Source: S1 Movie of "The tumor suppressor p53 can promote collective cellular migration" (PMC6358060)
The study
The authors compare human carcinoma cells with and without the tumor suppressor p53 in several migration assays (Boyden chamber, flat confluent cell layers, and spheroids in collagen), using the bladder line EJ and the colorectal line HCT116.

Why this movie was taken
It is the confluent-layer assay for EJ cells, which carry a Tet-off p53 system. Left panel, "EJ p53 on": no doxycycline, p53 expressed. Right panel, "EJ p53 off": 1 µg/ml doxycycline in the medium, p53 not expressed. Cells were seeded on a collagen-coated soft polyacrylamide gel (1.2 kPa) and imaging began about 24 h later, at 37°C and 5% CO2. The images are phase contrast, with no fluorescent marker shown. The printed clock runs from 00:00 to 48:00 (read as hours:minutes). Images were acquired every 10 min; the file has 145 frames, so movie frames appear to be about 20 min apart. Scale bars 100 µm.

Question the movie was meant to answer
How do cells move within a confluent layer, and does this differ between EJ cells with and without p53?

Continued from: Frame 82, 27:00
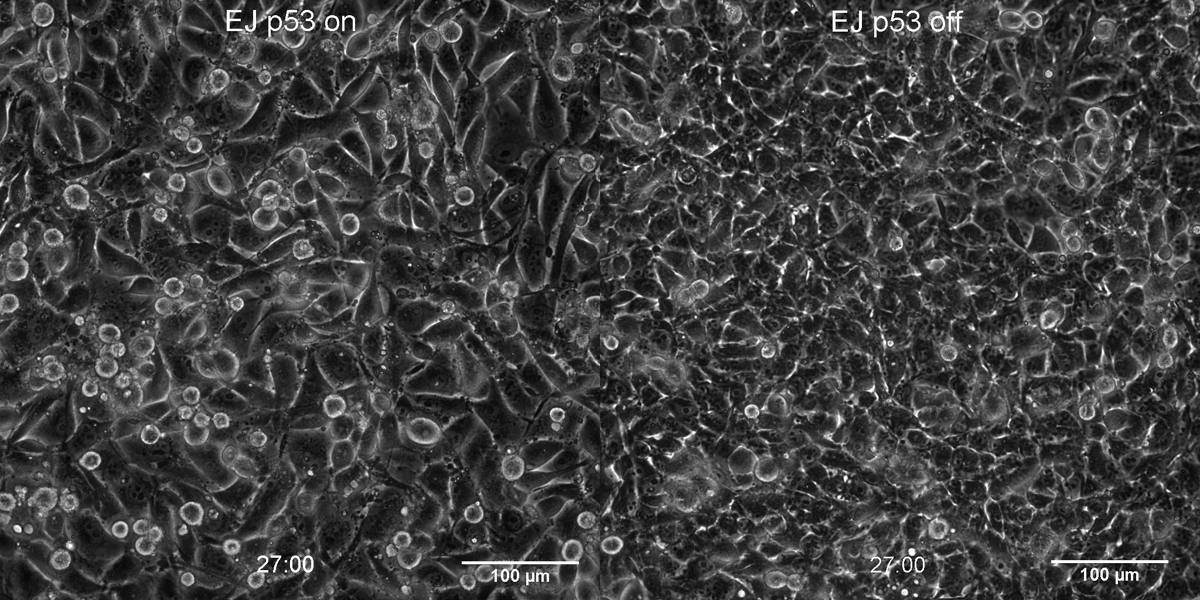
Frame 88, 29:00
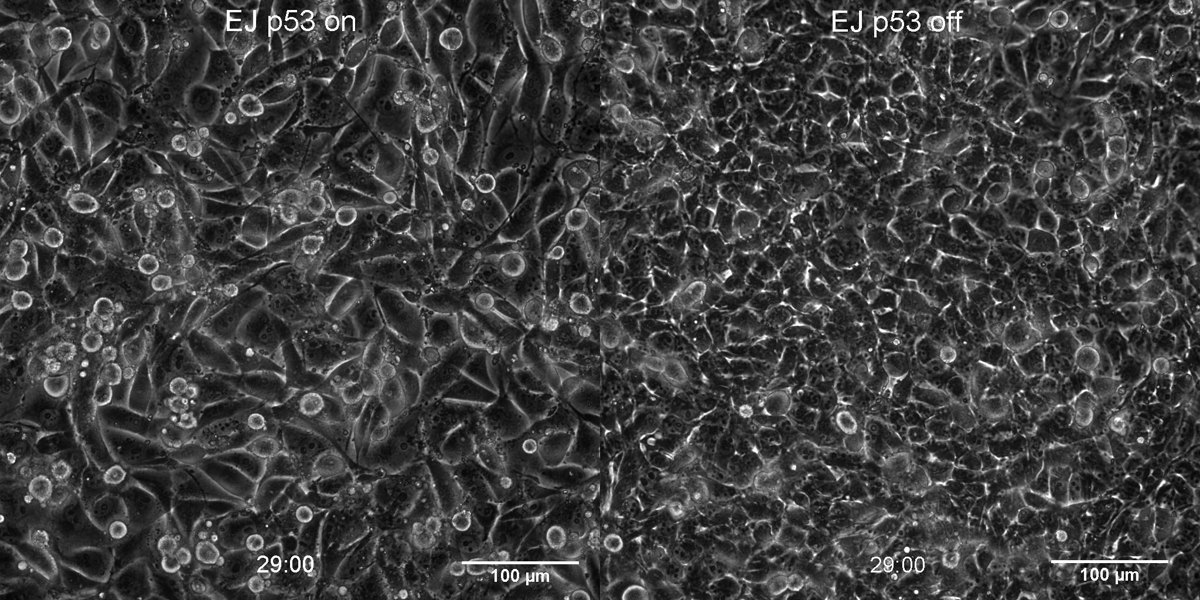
The p53-expressing cells assemble a new aligned group within about two hours, probably as contact guides them to elongate along shared axes while traction pulls them past one another. Beneath the crowd of round cells, broad polygonal cells give way by 28:20 to long, curved spindles that arc side by side. Next to these, a broad cell group with a rounded outer margin resolves between 28:00 and 29:00 into a fan of narrower cells. A bright oval cell beside this rearrangement stays nearly in place from 27:40, again showing that loosely attached cells report sheet motion poorly. Several separate spheres draw into a compact, beaded cluster by 28:40, consistent with clumping and fragmentation of dying cells. A nearby dome flattens by 27:40, probably by regaining adhesion.

The layer lacking p53 stays compact and cobblestoned, but a cell in it divides: a sphere at 27:40-28:00 is a clean touching pair at 28:20 and has lost its raised outline by 28:40-29:00. Such quick respreading would add cells to the sheet with little sign left behind. Two pale domes also become indistinct by 29:00, probably respreading, while a bright oval cell appears around 28:20, perhaps by rounding for mitosis or loosening adhesion. A sphere elsewhere shifts only about 5 µm.

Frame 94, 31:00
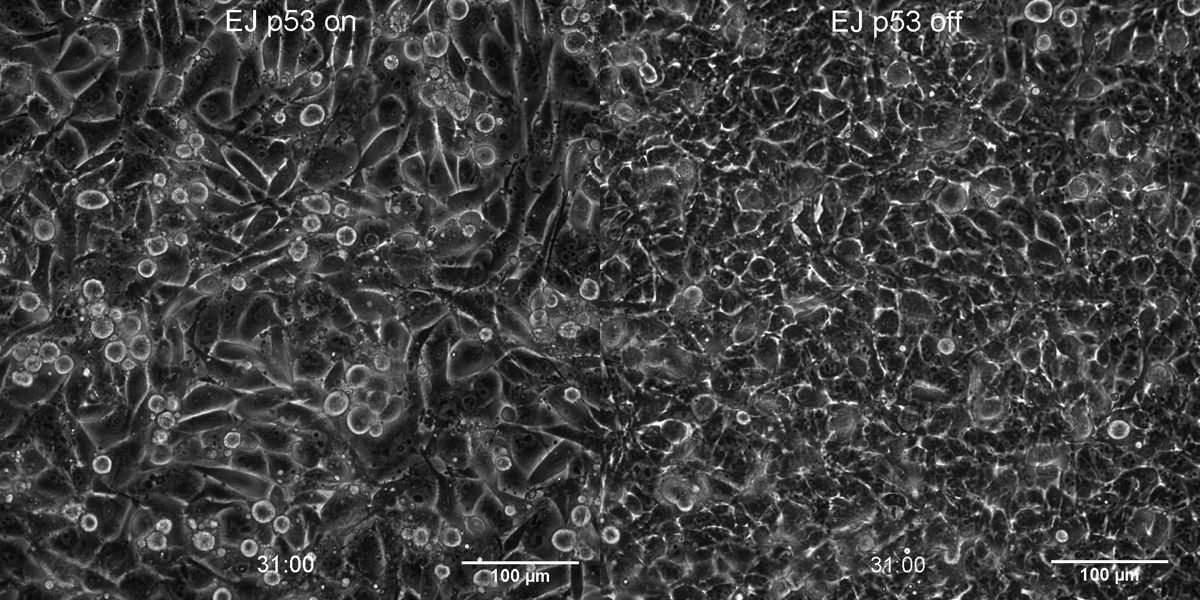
The p53-expressing cells keep switching between raised and spread states, and the balance differs from place to place. Near the middle of the layer, a sphere broadens from 29:20, shows a visible interior by 29:40 and is no longer distinct at 30:00. It probably regained adhesion and respread within about an hour, with no division visible. Below it, the curved fan gives way to a raised mound, which resolves into a cluster of smooth round cells by 30:40-31:00. Those cells may have lost grip or been squeezed upward by neighbours, while the granular material among them suggests some death.

Elsewhere, a granular cluster loosens into separate spheres, and by 30:40 narrow cells fan out beneath another such cluster. Long, curved spindles also run together near the outer edge, again showing only local alignment.

In the layer lacking p53, the bright oval cell I noted at 28:20 dims by 31:00 without visible division, favouring respreading over mitosis. One sphere shifts about 7 µm in two hours, and the cobblestone sheet stays closed.

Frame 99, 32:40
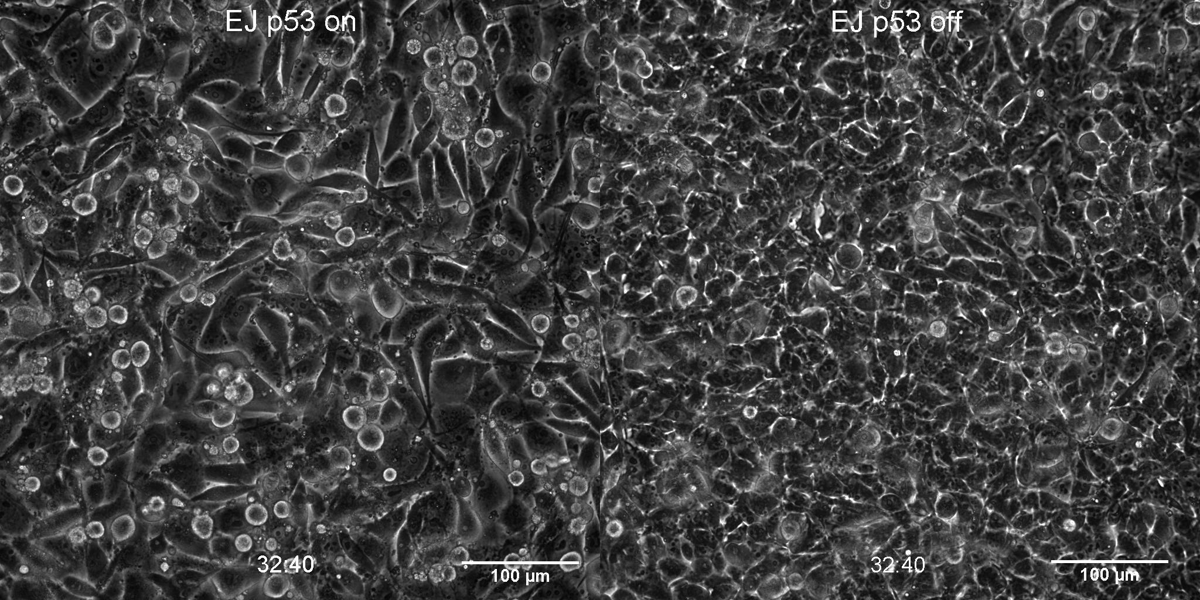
The p53-expressing cells keep moving between attached and raised states, and some of the raised cells now fragment. Below the middle of the layer, a lens-shaped cell at 31:20 is a sphere by 31:40. It stays round at 32:00, then lowers and dims by 32:40 without visible division, so it probably respread. A large blebbed cluster lies beside it from 32:00. This suggests death, either of a newly rounded cell or in the earlier granular group if that drifted and clumped. The nearby mound of smooth round cells thins to a few spheres, some probably reattaching, while oval domes rise above it. A star of spindles gives way to broad cells, one with a clear nucleus, yet a fan near the top persists.

In the layer lacking p53, a sphere, then a pair, becomes a granular cluster by 32:20-32:40, probably another p53-independent death. Elongated neighbours now lie beside it, perhaps closing in. One isolated sphere shifts about 18 µm, another about 6, within a still compact sheet.

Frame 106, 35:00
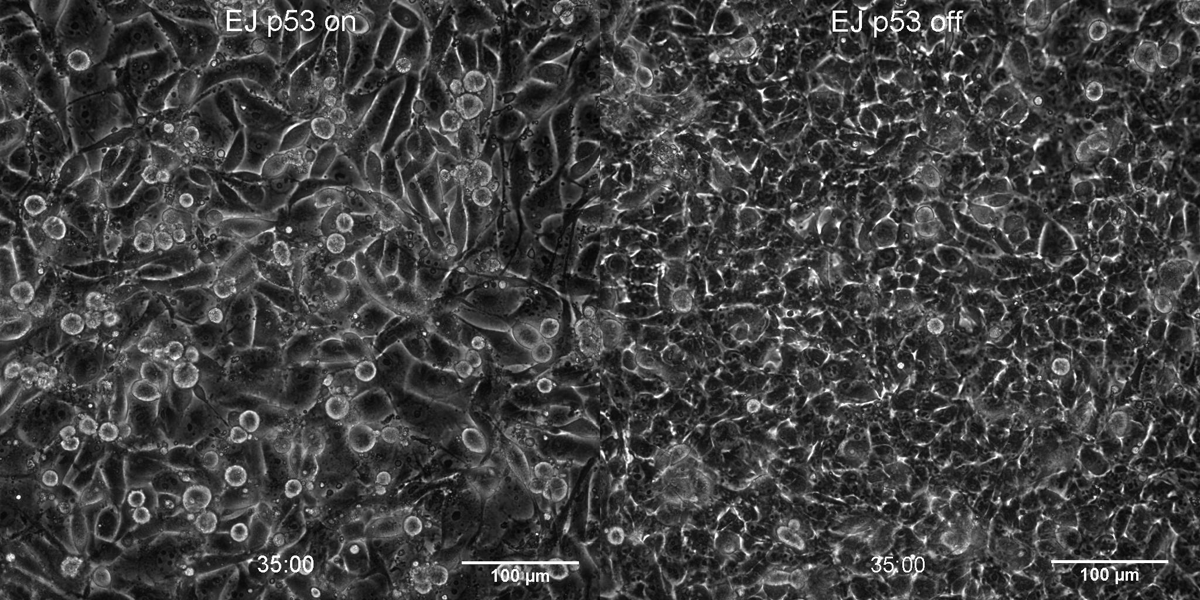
The p53-expressing cells keep exchanging space locally, probably by stretching through narrow gaps while actomyosin pulls neighbours into the room they free. Below the middle of the layer, dark spindles elongate along a diagonal from 33:20, one reaching roughly 100 µm by 34:20. By 35:00 broad polygonal cells lie there instead; the spindles probably retracted or slipped beneath them. Of two oval domes above this site, one lengthens by 33:20 and seems to merge into an arc of flatter cells by 34:00, consistent with respreading without division. The fan near the top persists until at least 34:40. Two large spheres shift only about 10-15 µm meanwhile. The blebbed cluster loosens by 34:40, leaving an intact sphere among small fragments, so not every cell in it was disintegrating.

In the layer lacking p53, the granular cluster disperses and its elongated neighbours give way to shorter, polygonal cells, perhaps as the site fills in. Isolated spheres mostly shift 2-5 µm above the closed, compact sheet.

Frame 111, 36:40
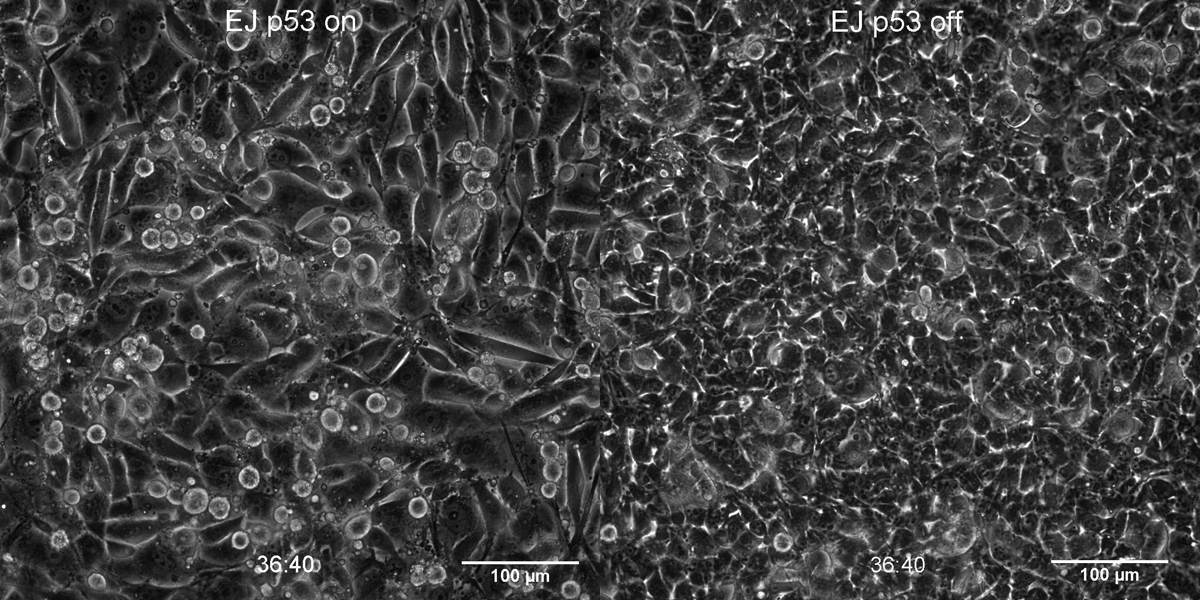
The p53-expressing cells break up one long-lived aligned group and build another within about 100 minutes, so local order keeps being remade rather than spreading. The fan near the top still converges at 35:20, but broadens into polygonal and short tapered cells by 36:00. From 35:40, cells below it draw into a star around one point. One becomes a dark, wedge-like process roughly 100 µm long by 36:40, probably stretching through a gap as its neighbours pull.

Between these groups, flatter cells give way to a bright, rough-surfaced sphere at 35:20 that dims and lowers by 36:40 without visible division, probably through regained adhesion. Beneath the round cells nearby, granular material resolves into a broad oval body by 36:20, perhaps a swollen, dying cell or one spreading under debris.

In the layer lacking p53, a second round cell appears beside a sphere by 35:40, and the two then come closer, favouring drift or separate rounding over division. Two isolated spheres shift about 5 and 9 µm above the still compact sheet.

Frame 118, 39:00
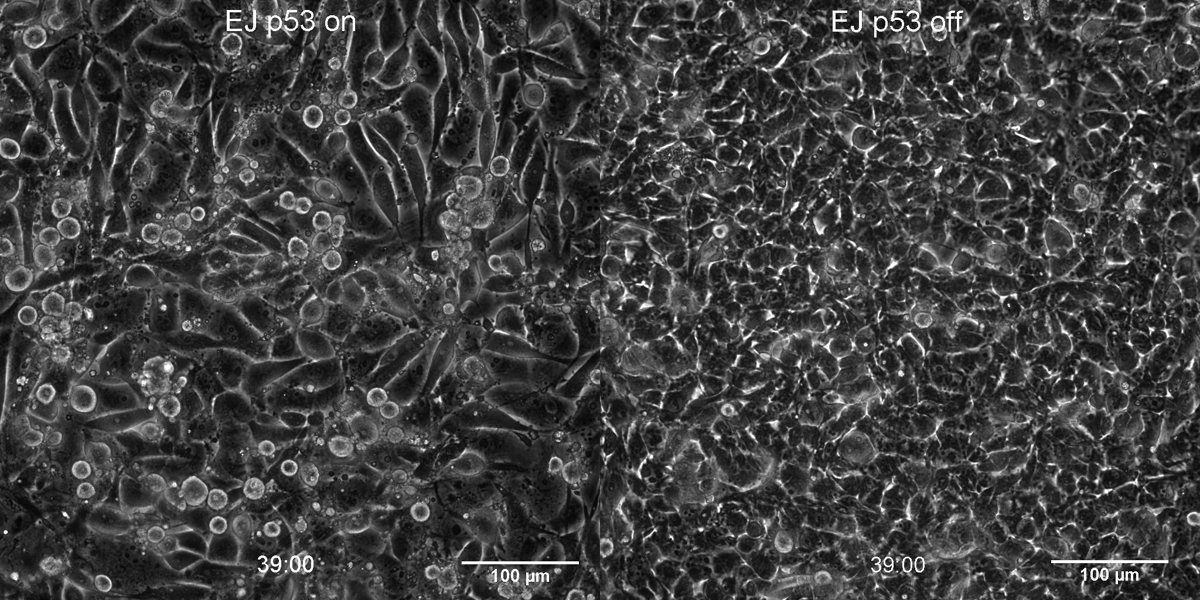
At least one more p53-expressing cell divides inside the crowded sheet, in a clear mitosis, so some cells still cycle with p53 on. Near the middle of the layer, a low, lens-shaped cell, probably the parent, is followed by a smooth sphere at 38:00. It becomes oval at 38:20, bilobed at 38:40 and a touching round pair by 39:00. The daughters have not yet respread, and chromosomes cannot be followed here.

The star of spindles reorganises around it: the dark, wedge-like process thins by 38:00 and shorter tapered cells lie there by 39:00, probably after it retracted or slipped beneath neighbours. Above, long spindles gather into a converging fan from about 37:20, while nearby domes flatten, consistent with respreading. A granular cluster tightens into a blebbed mass roughly 40 µm wide, probably dying cells clumping.

The layer lacking p53 stays closed and cobblestoned, with small shape changes, few round cells above it and local speed of only about 2 µm per hour, roughly a quarter of that with p53.

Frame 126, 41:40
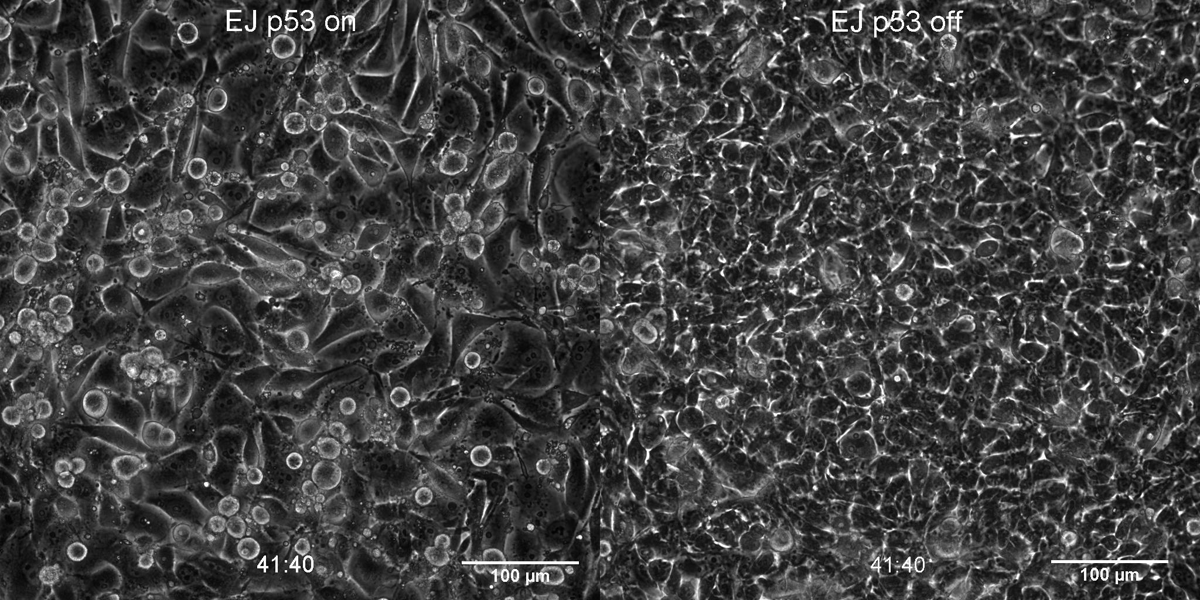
The p53-expressing cells again swap one local order for another, probably by releasing trailing adhesions in one group while contact and traction align the next. In the upper-middle layer, the long spindle fan shortens; a thin, dark process at its tip lasts until 40:40 but is gone by 41:20, consistent with retraction or slipping underneath. Beside it, cells beneath a crowd of round ones elongate into a new parallel group from about 40:20, still present at 41:40. Broad, flat cells with clear nuclei spread nearby.

Below the middle, one sphere from a touching pair stays refractile throughout, while its partner probably lowers into an oval cell, so regained adhesion is uneven. Under the blebbed mass, which shifts only about 10-15 µm, a dome becomes a bilobed pair by 41:40, possibly a division.

In the layer lacking p53, two large, pale cells become raised by 40:00 and 40:40 without visible division. One isolated sphere shifts roughly 25-30 µm, another about 10, above the closed cobblestone sheet.

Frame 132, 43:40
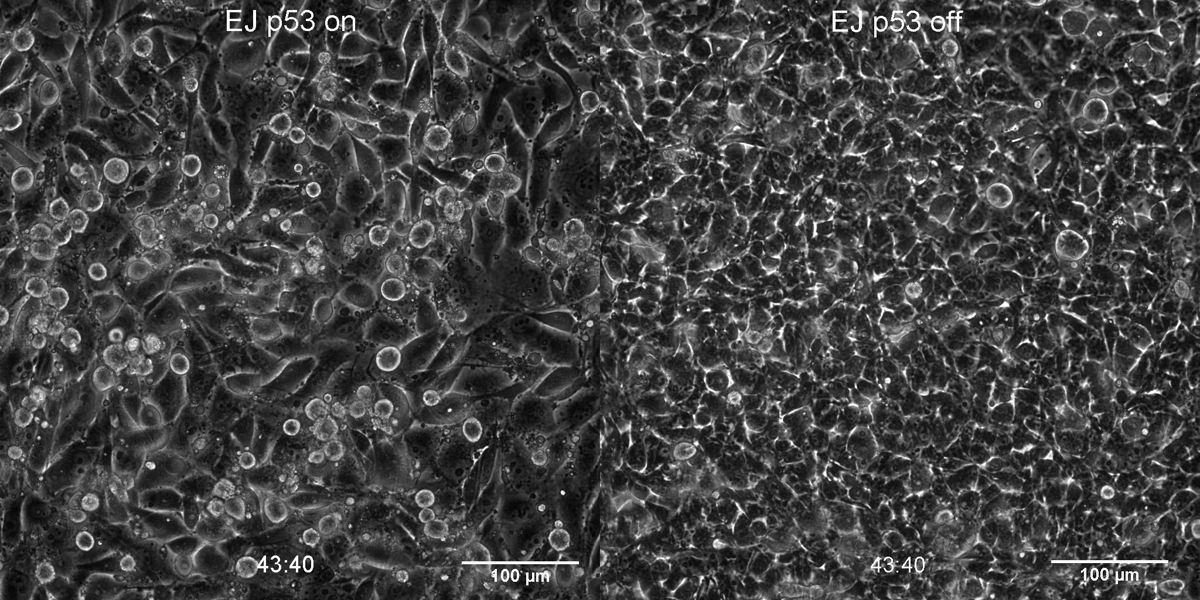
The p53-expressing cells are still pulling free of the crowded sheet one at a time, over about an hour. Below the middle of the layer, an oval cell beneath an upright spindle at 42:00 domes up by 42:20 and is a bright sphere by 43:00. A dome above it rounds similarly by 42:40. Neither has divided by 43:40, so mitotic entry and simple loss of adhesion both remain possible. Beside them, upright spindles and a broad wedge-shaped cell give way to oblique, lens-shaped cells, probably as contact and traction reset their shared axis. A large dome nearby becomes irregular and granular, with smaller round bodies there by 43:40, suggesting fragmentation. The blebbed mass also loosens.

In the layer lacking p53, a large pale cell brightens into a sphere from 42:20, and two others emerge by 43:40, perhaps rounding for mitosis. One small sphere apparently travels about 50 µm, possibly by drifting, over the still closed cobblestone sheet.

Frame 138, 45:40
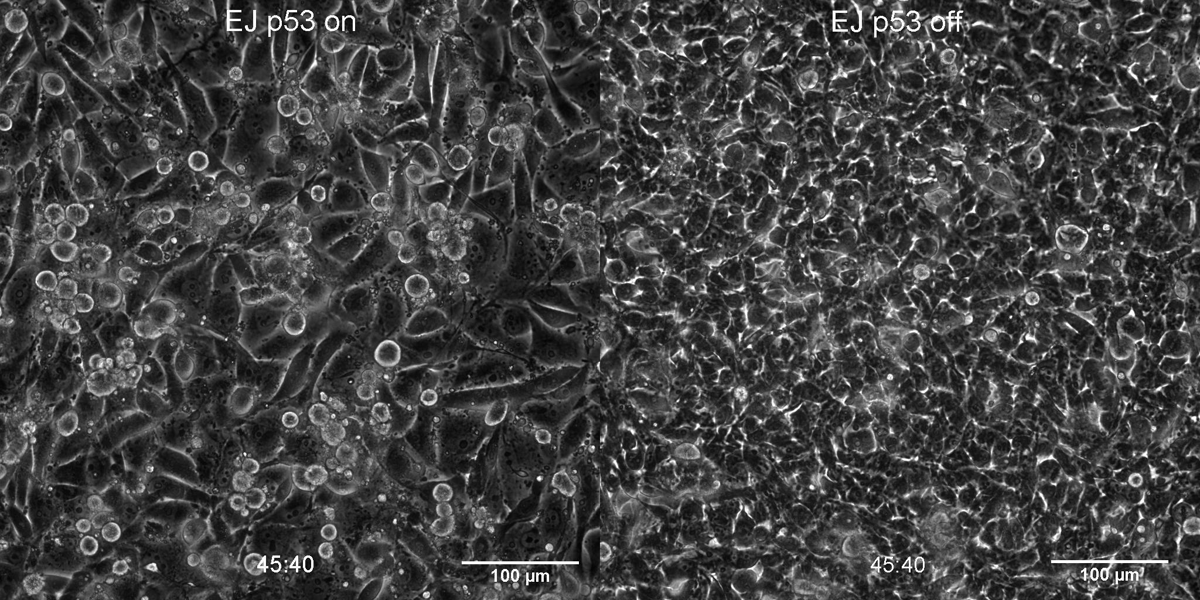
A p53-expressing cell probably divides in the crowded sheet, and its likely daughters start to lower within about 20 minutes without flattening. Beside the beaded cluster of round cells, a low cell gives way to a smooth sphere by 44:40, a bilobed body at 45:00 and a lower, dimmer pair of domes at 45:20 that still stands proud of the sheet at 45:40. Just below, a bright sphere dims from 44:00 and is a lens-shaped cell with a visible interior by 44:40, probably rebuilding adhesions without dividing. Rounding therefore leads to different outcomes in adjacent cells. Toward the other margin, upright spindles align from about 44:40, while a dark three-armed process draws out by 45:00 and is hard to recognise at 45:40, probably through retraction or slipping underneath.

In the layer lacking p53, two of the three large pale spheres lose their raised outlines by 44:40, each within about 20 minutes, one leaving a broad, flat cell. No clear paired daughters appear, but likely daughters elsewhere in this layer flattened within an hour of a visible split, so with 20-minute sampling I cannot choose between division and respreading. The third stays raised over the closed cobblestone sheet.

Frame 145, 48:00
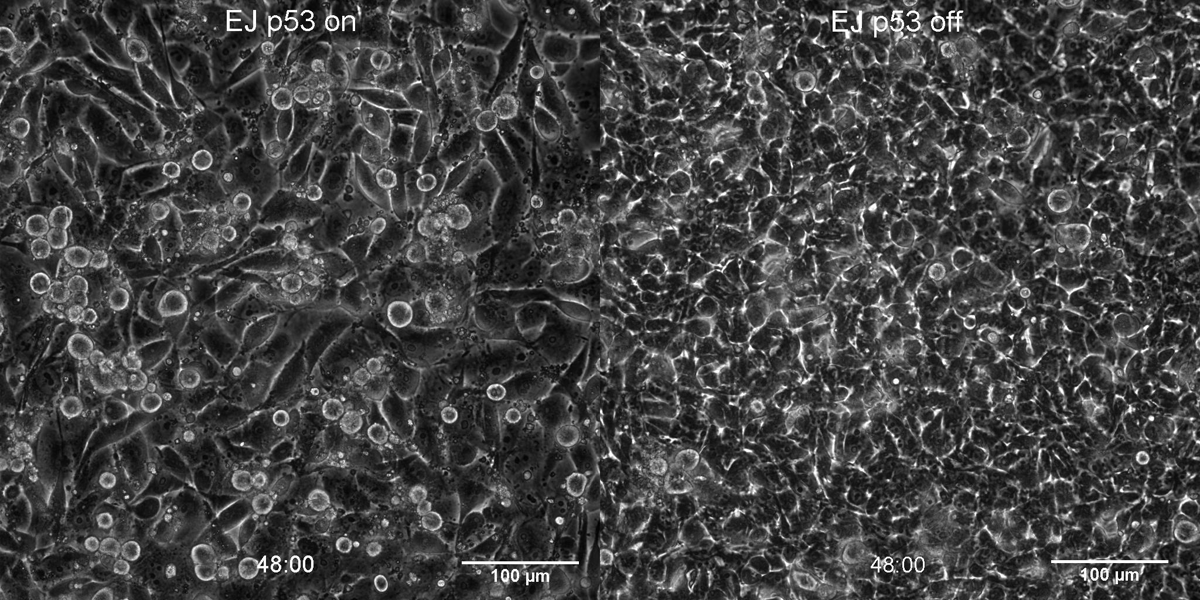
The p53-expressing cells end the movie still rearranging, with raised cells taking three different routes close together. Below the middle of the layer, one bright sphere dims at 46:00 and is gone by 46:20 without visible division, so it probably respread. Beside the largest sphere, another turns irregular from about 47:20 and granular among small bodies by 48:00, suggesting death, although it may simply have met drifting debris. A teardrop-shaped cell keeps a tapered end until 46:40, then becomes oval and finally round, probably by withdrawing its last adhesion. The likely daughters of the 44:40 division stand out again as a bright two-lobed body at about 46:20, so they had not fully regained adhesion. The largest sphere moves roughly 30-35 µm undivided, possibly carried.

In the layer lacking p53, the third large pale sphere dims and becomes granular by about 47:20, leaving respreading or death possible.

Over 48 hours, both sheets stay closed. The p53-expressing cells show local, changing alignment rather than sheet-wide flow, and move faster throughout: about 6 µm per hour early and 8 at the end, while cells lacking p53 slow from about 4 to 2 as they pack more tightly, perhaps through greater proliferation. Motion is shared only over a cell or two in either sheet.

